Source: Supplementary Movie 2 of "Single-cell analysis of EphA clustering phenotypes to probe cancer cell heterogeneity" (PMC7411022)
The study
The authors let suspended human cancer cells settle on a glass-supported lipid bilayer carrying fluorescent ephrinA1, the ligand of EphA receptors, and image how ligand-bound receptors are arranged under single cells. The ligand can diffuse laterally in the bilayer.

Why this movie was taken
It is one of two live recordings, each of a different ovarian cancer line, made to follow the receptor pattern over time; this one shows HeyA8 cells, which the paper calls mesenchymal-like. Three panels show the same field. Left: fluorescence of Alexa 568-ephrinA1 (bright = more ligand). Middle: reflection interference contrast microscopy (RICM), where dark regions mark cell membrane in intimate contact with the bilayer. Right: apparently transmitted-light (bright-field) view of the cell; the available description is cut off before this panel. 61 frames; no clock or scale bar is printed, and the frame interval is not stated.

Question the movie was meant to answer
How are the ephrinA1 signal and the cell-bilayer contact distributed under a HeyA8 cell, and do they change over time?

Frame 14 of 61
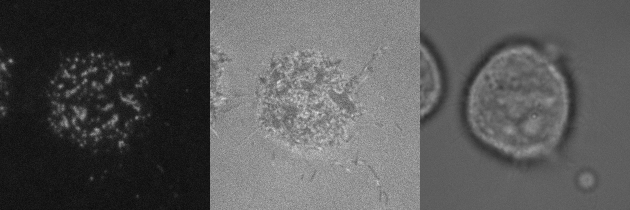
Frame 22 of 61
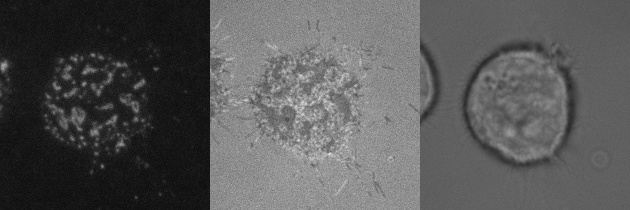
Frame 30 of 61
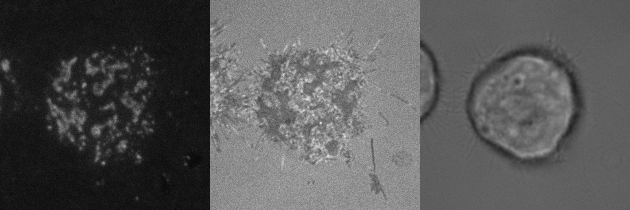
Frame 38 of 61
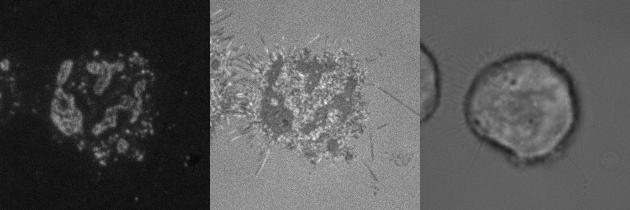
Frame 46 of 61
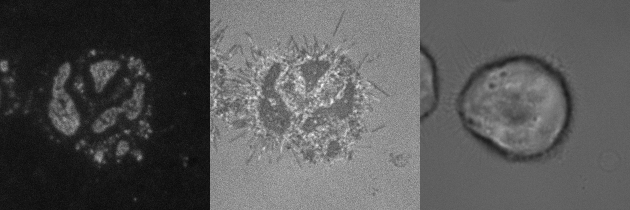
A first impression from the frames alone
The darkest RICM contact seems to lie in the ligand-poor lumen of an ephrinA1 ring. Frames: from about frame 21 a small spot darker than the rest of its tight-contact island appears in RICM and can be followed into the low to mid 40s. Its position overlaps, by eye, the dim interior of the ephrinA1 ring (frames 18-28), and it stays recognisable as the island is absorbed into the large domain. Known: darker RICM usually means closer apposition. If the overlap holds, the closest contact is not the richest in ligand, contrary to the simple rule that more Eph-ephrin bonds give tighter contact. Inference: ligand may have been pulled into the cell or cleaved there while the membrane stayed close, another adhesion may hold the centre, or dense cytoplasm or an organelle may darken the reflection.

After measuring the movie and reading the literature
One dark contact spot, not in ligand-ring hole
Under one ovarian cancer cell, one small spot looks darker in reflection than the rest of its tight contact for at least 13 minutes, but it lies outside the main hole of the ligand ring, and the slight shortage of ligand there comes and goes while the spot stays dark.

HeyA8 cells on a fluid ephrinA1 bilayer gather ligand into islands where the membrane lies close to the bilayer and looks dark in RICM. The first reader saw one point darker still and placed it in the ligand-poor lumen of a ring-shaped island. Everything below is one spot in one cell. Its cause and the membrane height are untested: that needs multi-wavelength RICM, actin and membrane labels, and more cells.

The spot is real. Its raw contrast is clearly negative in 26 of 26 frames from 20 to 45, 13 minutes at 30 s per frame, and it is the darkest reflection minimum in ligand-rich domains in 9 of 9 windows over that time. By frames 44-46 other points match it. It was not dark before contact.

It is not in the main lumen, which lies 7-8 px away. That lumen has 38 grey levels less ligand than the ring wall, but nearly the same reflection (difference 1.1 +- 0.8 over 20 frames). The spot lies instead on a shallow dip in the ring's lower-left wall. In frames 21-28 ligand there is 7-16 grey levels below its surround under five measured registrations; a one-pixel error in one direction could remove this.

The dip is near zero in frames 36-45 while the spot stays dark, then returns in frames 52-61 in 10 of 10 frames. Thus ligand shortage is neither constant nor purely early. The local darkness does not follow the local dip (rho -0.20, p 0.33). But against full independence, the spot darkens slightly while its absolute ligand rises, darker contact goes with more ligand across all domains (r -0.41 to -0.63), and most other lumens are lighter than their surrounds. In PEO1, 15 of 16 darkest minima are ligand-bright. The ordinary rule therefore survives.

A focal patch of closer apposition is my best guess, at 45%. An organelle above the membrane, a protrusive actin core and a trapped defect remain open. A bright-field dark disc at frames 17-20 hints at an organelle, but fades while the spot persists.

The source paper shows this same cell in Fig. 2b and does not mark or discuss the spot. The nearest known result is the podosome core on fluid RGD bilayers, darkest in interference reflection and depleted of ligand (PMC7070051). What is left as new is a single unlabelled example on ephrinA1, which makes this a low-scoring observation.

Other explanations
1. Dense vesicle, granule or organelle above the membrane: about 25%. For: bright-field there is 11-14 grey levels darker than its surround in F18-20, radial symmetry at the 98.8th percentile in F17-19. Against: best of 56 pixels in one of 10 windows; bright-field contrast fades and reverses by F34 while RICM stays dark.
2. Podosome- or invadopodium-like protrusive core: about 12%. For: published cores on fluid RGD bilayers are darkest in IRM and ligand-depleted; the dip is present early and again late. Against: dip near zero in F31-45, no integrin ligand added, no actin label.
3. Bilayer or glass defect, or trapped debris: about 12%. For: nearly fixed position; a patch elsewhere is dark in both channels (F 11.8 against 20.7; RICM 137.6 against 143.9). Against: not dark at F1-8, drifts about 3 px, later carries ligand equal to its surround.
4. Ligand uptake or cleavage causing the darkness: under 5%. The dip vanishes while darkness remains. Order of onset is not resolved, because F17-19 shows both a dip and slight darkness.
5. Noise or compression making the spot: under 2%. Misregistration could still account for part of the ligand dip.

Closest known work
PMC7070051 (opened, passages), the nearest: on fluid RGD bilayers, podosome cores in REF52 fibroblasts have the lowest IRM intensity and RGD below background, attributed to protrusive F-actin. Same: a small darkest-contact point on a mobile-ligand bilayer, with ligand around it. Different: integrin/RGD, actin labelled, core clearly ligand-depleted. Left as new: only one unlabelled example on ephrinA1, off the main lumen and with a ligand dip that comes and goes.
PMC8397371 (opened, passages): EphA2-ephrinA1 clustering on patterned mobile membranes with reflection interference images and actin; no sub-domain dark spot in the passages read.
PMC4846324 (abstract only): integrin-beta3 clusters on RGD membranes recruit endocytic machinery.
Greene 2014 (ephrinA1 trans-endocytosis) is cited in PMC8397371 but was not found by search or read.

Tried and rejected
Overlap with the main lumen: rejected. Mark on the glass before contact: not seen in F1-8. Bright-field organelle ring: suggestive in F17-22 only. My first draft's claims that ligand shortage was only early, and that the dip came before the darkness, failed the recheck in a check and are withdrawn. The automatic lumen tracker in a check picked pixels outside the ring; its lumen and distance values are unused. A check failed and was rerun as a check. The weakening at F46-49 means that the dark spot in F52-61 may not be the same object.

